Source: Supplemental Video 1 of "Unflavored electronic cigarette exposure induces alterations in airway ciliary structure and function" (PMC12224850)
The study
The authors grow primary human airway basal stem cells from donors with no history of smoking or lung disease into a layer of airway epithelium at an air-liquid interface (ALI). They expose the cultures to unflavored e-cigarette aerosol (PG:VG 30:70 with 5% nicotine; 5 min, twice a day for 10 days, starting on day 14 of ALI) or to room air, and study the motile cilia of the ciliated cells.

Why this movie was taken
It is the example of the room air control, paired with a video of an exposed culture. The culture membrane was cut out, mounted on a slide under a coverslip and filmed live by high-speed DIC (transmitted light, grey, no fluorescent marker) with a 63x oil objective. It is a single field of view. Videos were recorded at 400 frames per second for 3 s; the file has 977 frames. No clock or scale bar is visible. The donor is not stated.

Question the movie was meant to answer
Where in the field do cilia move in a room air control culture, and how do they beat?

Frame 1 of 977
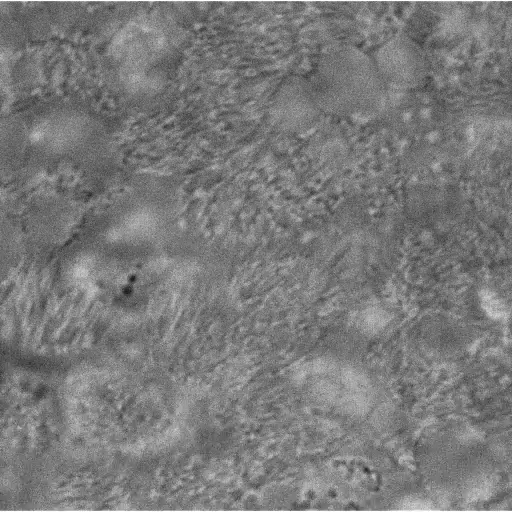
This is a human airway epithelium seen from its apical face, where multiciliated cells carrying roughly 200 or more motile cilia each normally sit among secretory cells, with basal stem cells hidden beneath. In each cilium, dynein motors walking on the microtubule doublets make the axoneme bend. The cilium drives forward in a stiff power stroke and swings back in a more curved recovery stroke, usually many times per second, and neighbouring cilia beat slightly out of phase so that fluid and mucus are pushed along. This room air culture sets the baseline: which cells have moving cilia, and how those cilia beat, without aerosol exposure.

The epithelium is already well differentiated, with dense ciliary carpets over much of the surface. Cilia lying obliquely appear as fine parallel streaks, while the dots at mid-field are probably cilia seen nearly end-on or their tips. Their lean differs between patches, which could reflect different beat phases or imperfect alignment between cells. Smooth, rounded domes interrupt the carpet, probably bulging apices of secretory or other non-ciliated cells, although cilia above or below the focal plane would also be lost there. One frame freezes any stroke, so it shows where cilia are but not yet which ones beat.

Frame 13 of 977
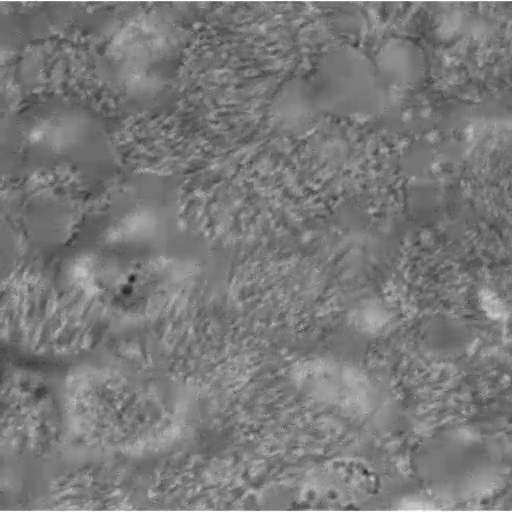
Cilia in some patches are now seen moving, while the cell bodies beneath stay put. Beside the paired domes at the upper edge, a tuft that was indistinct becomes a fan of curved cilia, clearest in the later part of the interval. In the lower-right carpet, oblique streaks give way to shorter, flatter ones. Dynein-driven bending probably swings these cilia through part of a stroke, changing their tilt and bringing different lengths into focus. The domes and dark granules hold position, so drift of the whole culture is unlikely.

Much of the central carpet keeps nearly the same pattern. If distinct frames follow one another at 400 per second, only about 15 ms has passed, a fraction of a typical human airway beat of roughly 10 per second, so these cilia could be slow, between strokes or immotile. No full cycle is visible yet, so power and recovery strokes cannot be told apart. The smoother domes reflect video compression, not a cell change.

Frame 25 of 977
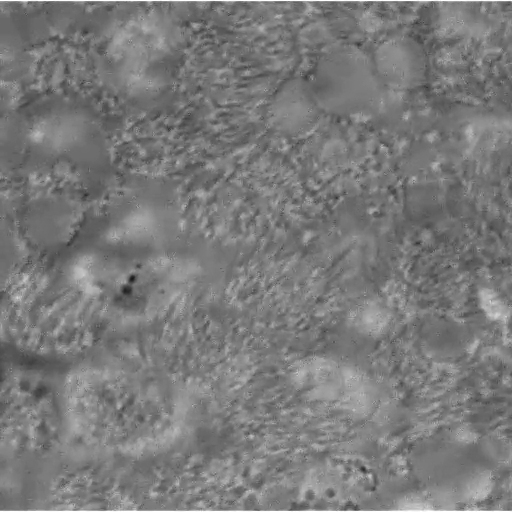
Beating now shows in the lower-left carpet, where cilia below the dark granules change posture step by step: steep, nearly straight streaks become more oblique and curved, and those at the far left shorten into a bright cluster, probably as their shafts tilt toward the optical axis. The granules and the rounded domes beside them stay put, so axonemal bending, not sliding tissue, best explains the change. Nearby cilia are caught at different tilts, fitting beating that is not in unison, though imperfect alignment between cells could look the same.

At the upper edge, the fanned tuft beside the paired domes has lost its fan shape. Its cilia have probably swung on out of that posture, but a full cycle is not established. Cilia at the edge of the central carpet, right of the granules, now stand out as short, distinct shafts, which weakens the idea that this region is immotile, although sharper compression detail may contribute. Stroke direction and frequency remain unresolved.

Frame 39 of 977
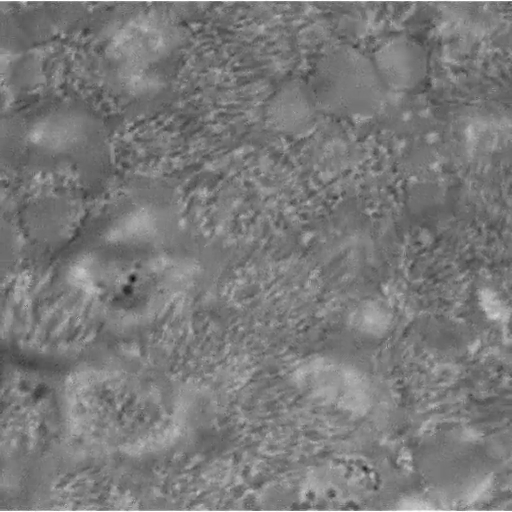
At least one ciliated tuft now seems to be coming round to a posture it held earlier, the first hint of a repeating beat. Above the paired domes, cilia begin to splay again late in the interval; by frame 39 they most resemble the half-open tuft of frames 5 to 7, shortly before its full fan around frames 9 to 13. One cycle is therefore about 34 file frames: about 24 beats per second if distinct frames are 2.5 ms apart, or about 10 if the file spans the full 3 s. The second is nearer the roughly 12 per second measured in human tracheal cilia (PMC7468155), but one tuft cannot settle the timescale.

In the lower-left carpet, the bright cluster at the far left gives way to longer, steeper shafts, as expected if these cilia swing back toward the focal plane. Fine parallel shafts also emerge beside the small dome at mid-right. The granules and domes stay anchored, so axonemal bending remains the likely cause. The upper central carpet changes much less, and the power stroke's direction is still unclear.

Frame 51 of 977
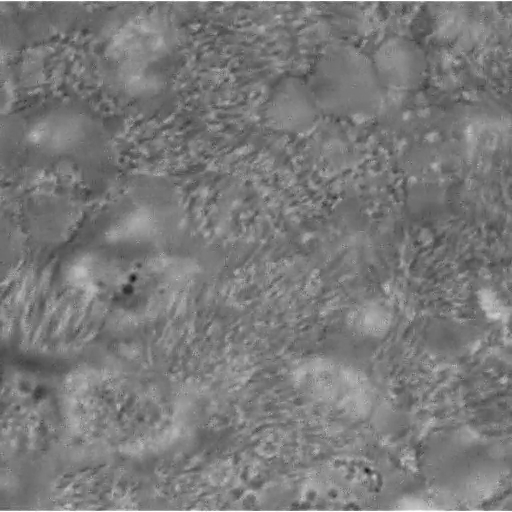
Ciliated cells along the left side are now clearly beating, including parts of the upper carpet that I had described as changing little. Beside the large left dome, a bright shaft lying along the dome's edge disappears early in the interval, while another comes into view along the patch's lower border. Dots nearby lengthen into oblique streaks, probably as cilia swing from near end-on toward the focal plane. The domes and granules beside them barely move, so axonemal bending still explains this best.

In the lower-left carpet, shafts lengthen and line up into a steep parallel array, and at the far left they return almost to their frame 1 posture, which suggests a cycle near 50 file frames there. Above the paired domes, meanwhile, the fan opens fully around frames 43 to 47 and is closing again by 51, as it was around frame 17. That supports the shorter cycle of about 34 file frames in that tuft. The two groups therefore seem to beat at different rates, not just in different phases. Power and recovery strokes remain indistinguishable.

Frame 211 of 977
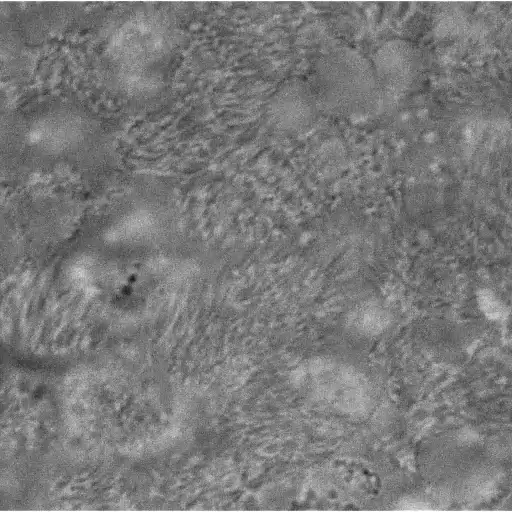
The ciliated cells keep beating with no clear change in pattern. After many strokes the domes, granules and carpets remain almost in place, so dynein-driven bending is cycling within a stable epithelium. In the far-left part of the lower-left carpet, cilia pass about three times through the foreshortened bright-cluster posture, near frames 82, 132 and 183, and between these they stand as steep parallel shafts, as they do again by about 199 to 211. The upper-left carpet again brings a bright shaft into view along its lower border, so this posture also recurs.

The far-left patch therefore cycles about every 50 file frames, more slowly than the 34-frame tuft above the paired domes, and each keeps its own rate. Fifty frames would be about 16 beats per second if distinct frames are 2.5 ms apart, or 6 to 7 if the file spans 3 s. Both are plausible for human airway cilia, so frequency no longer favours either timescale. The smooth domes still show no cilia, fitting non-ciliated cells, and stroke direction remains unresolved.

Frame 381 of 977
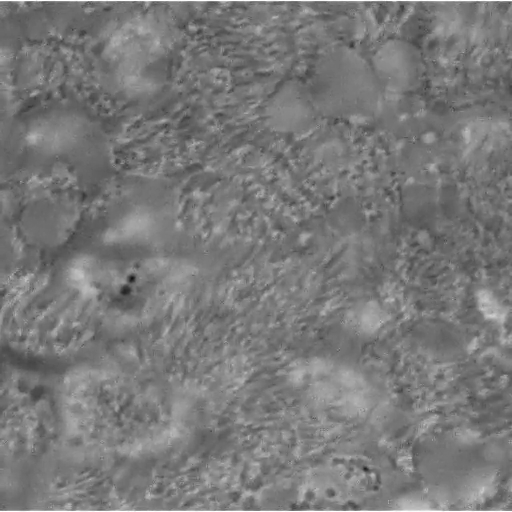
The ciliated cells are still beating in the same places, and neither the pattern nor the tissue has clearly changed after several more cycles. The lower-left carpet goes through one recognisable round: its cilia start in the bright, foreshortened cluster, stand as steep parallel shafts around frames 343 to 356, then lean over and shorten back into the cluster by about 375 to 381. That supports a cycle near 50 file frames at the far left and suggests a fairly steady rate, as expected if dynein activity is sustained.

Meanwhile, the upper-left carpet shifts from long streaks to shorter, dotted profiles, probably as its cilia tilt toward the optical axis. The bright shaft along its lower border lasts through much of the cycle, so it marks that patch's phase less well than I suggested. Above the paired domes, the fan is present around 337 to 350 and again around 381, as its 34-frame cycle predicts, so this tuft and the far-left cilia continue at different rates. The granules and cilia-free domes have crept by at most about half a percent of the field width, too little and too steady to explain the strokes. The power stroke's direction is still unresolved.

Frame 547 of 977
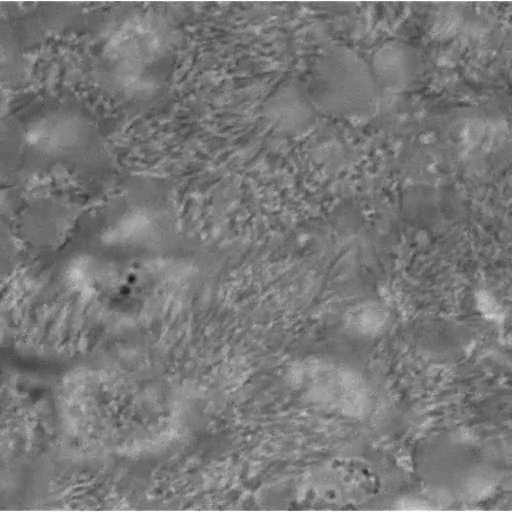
The ciliated cells are still beating after several more cycles, in the same carpets and among the same domes and granules, so there is no sign of ciliary arrest or cell loss. The tissue itself is creeping slowly: the paired domes have moved smoothly by nearly 1% of the field width since the start, far too slowly to be mistaken for beating. The lower-right carpet gives the clearest stroke. Its cilia look short and patchy around frames 497 to 503, extend into oblique shafts by 516 to 522, then lie flatter by 535 to 547, echoing the change near the start. Beside the small dome, steep parallel shafts present at 497 are lost by about 509, probably because they bend out of the focal plane.

The upper-left carpet goes from dots to long streaks but has not returned to its frame 497 posture by 547. It is slower than the far-left patch, not irregular: across this interval it repeats about every 66 file frames, with little variation between cycles. Each patch of cilia therefore seems to keep its own rate. The finer texture near frame 541 is a compression refresh. Power-stroke direction remains unresolved.

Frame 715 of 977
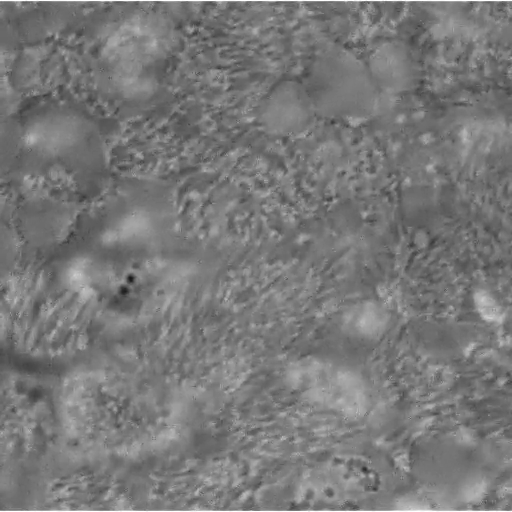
The ciliated cells are still beating after several more cycles, and the same carpets, domes and granule-bearing cells are in place apart from a slow creep of about 1% of the field width since the start. Sustained beating implies that the axonemes still have ATP for dynein, with no sign that ciliary activity is fading under the coverslip.

The lower-right carpet repeats its stroke. Its cilia stay short and patchy through about frames 665 to 687, then appear as oblique, parallel shafts by 691 and remain extended to 715. The switch looks quick, but it coincides with a compression refresh at 691, so it does not show fast and slow phases of the beat. In the lower-left carpet, long steep shafts at about 671 to 683 shorten and lean over by 693 to 707, and the far-left ones are lengthening again by 715, so patches still change posture at different moments.

The dotted mid-field patch, which I had left uncertain, is beating too, only more gently and slowly. Its end-on profiles shift and brighten in a cycle of about 80 file frames, against 34 in the fastest tuft, while the smooth paired domes show no such rhythm. Power-stroke direction is still unresolved.

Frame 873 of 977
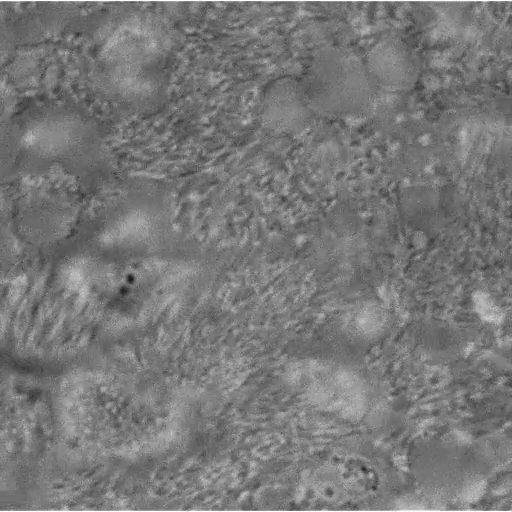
The ciliated cells are still beating after several more cycles, with no sign of arrest or cell loss. The same carpets surround the same cilia-free domes, although most landmarks continue to creep together, now by a little over 1% of the field width near the upper edge. Dynein keeps driving the axonemes within a largely stable epithelium.

The lower-left carpet again completes a recognisable round. Its far-left cilia stand as long, steep shafts around frames 823 to 829, lean and shorten through 835 to 848, gather into the foreshortened cluster by 854 to 861, and are steep again by 873, supporting their cycle near 50 frames. The swing into the cluster and the swing back take about equally long, and the cilia spend more of each cycle steep than clustered, so speed does not identify either one as the power stroke; the projection also hides part of the path.

In the upper-left carpet, dotted profiles lengthen into aligned streaks by 867 to 873, probably as cilia swing toward the focal plane. The dotted mid-field patch keeps its slow, gentle beat of about 80 frames per cycle.

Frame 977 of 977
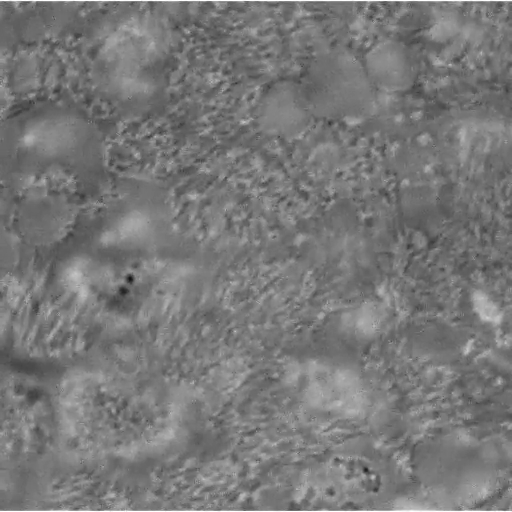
The ciliated cells are still beating at the end of the movie, in the same carpets and around the same domes and granules. In the lower-left carpet, dynein drives one more round at the far left: steep, long shafts around frames 927 to 946 shorten into the far-left cluster by about 952 to 963, then lengthen by 967 and stand steep again by 977. This fits a cycle of about 50 frames, so the rate in this patch appears steady. The shortening and the return look about equally abrupt, which again leaves the power stroke unidentified.

The upper-left carpet goes from aligned streaks at 939 to 946 to a tangle of dots by 965 to 977, probably as its cilia tilt toward the optical axis. It keeps its slower cycle of about 66 frames, so these two groups pass continually in and out of step.

Overall, beating is sustained and widespread but not uniform: the carpets, including the dotted mid-field, beat at different rates, while the smooth domes show no cilia. Absolute frequency and stroke direction stay unresolved.

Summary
Multiciliated cells in this human airway epithelium keep beating from frame 1 to frame 977. Known axonemal mechanics explain the motion: dynein slides the microtubule doublets, and structural constraints turn sliding into bending that can propel mucus. The far-left cilia of the lower-left carpet swing between steep, long shafts and a foreshortened cluster about every 52 file frames, with recognisable rounds at frames 343–381, 823–873 and 927–977.

Rates differ between patches and hold through the movie. The tuft above the paired domes is fastest, at 34 file frames per cycle and very regular; the upper-left carpet takes about 66, the lower band about 76, and the dotted mid-field about 82. If distinct frames are 2.5 ms apart, these span roughly 10 to 24 beats per second; if the file spans 3 s, roughly 4 to 10. Published human tracheal cilia average about 12 (PMC7468155), which does not decide between the timescales.

The kymograph crosses a bright tuft beside the smooth lower-right dome, which rocks through about 17 less regular cycles. Smooth domes, probably secretory or other non-ciliated cells, persist throughout. Most of the tissue creeps steadily in one direction, by about 1.5% of the field width at the upper domes.

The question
Cilia move across most of the field: in the lower-left, upper-left, lower-right and central carpets, the lower band, the tuft above the paired domes, and, with smaller excursions, the dotted mid-field. The large paired dome, the upper-left dome and the pale area above the dark granules show no rhythm. The small mid-right dome flickers with its neighbours, probably because cilia overlap or jostle it. Cilia tilt, bend and return repeatedly, each patch at its own rate, with no sign of arrest. Opposite swings at the far left take about equal time, so power-stroke direction and full waveform remain unresolved, as does absolute frequency, because timing is uncertain and much of the stroke leaves focus. One control field cannot show an exposure effect.

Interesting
1. Patches only a few tufts apart beat at rates differing more than twofold, so the field cannot be beating in unison. Cells may differ in maturity, calcium or cyclic-nucleotide signalling, or mucus load; coupling through fluid may be too weak to lock them under a coverslip. I am confident of the different rates, not of the cause. Mapping rate and phase in uncompressed, timestamped recordings, before and after washing off mucus, would test this.

2. Ciliary shafts lie along different axes: steep in the lower-left, flatter in the lower-right. Neighbouring cells may be imperfectly aligned, which could weaken directed transport. Confidence is moderate, because beat phase also changes apparent tilt. Bead flow maps plus basal-foot orientation by electron microscopy would test alignment.

3. Most landmarks creep together, but granules near the lower edge move only about a quarter as far as the upper domes. Stage or coverslip drift could explain the shared part; the unevenness could be tissue relaxing after mounting or yielding to ciliary forces. The shift is secure, its cause speculative. It also carries the rocking tuft across the fixed kymograph line, so the more frequent dark gaps late in that plot need not mean interrupted beating. Tracking landmarks before and after dynein inhibition would separate these possibilities.

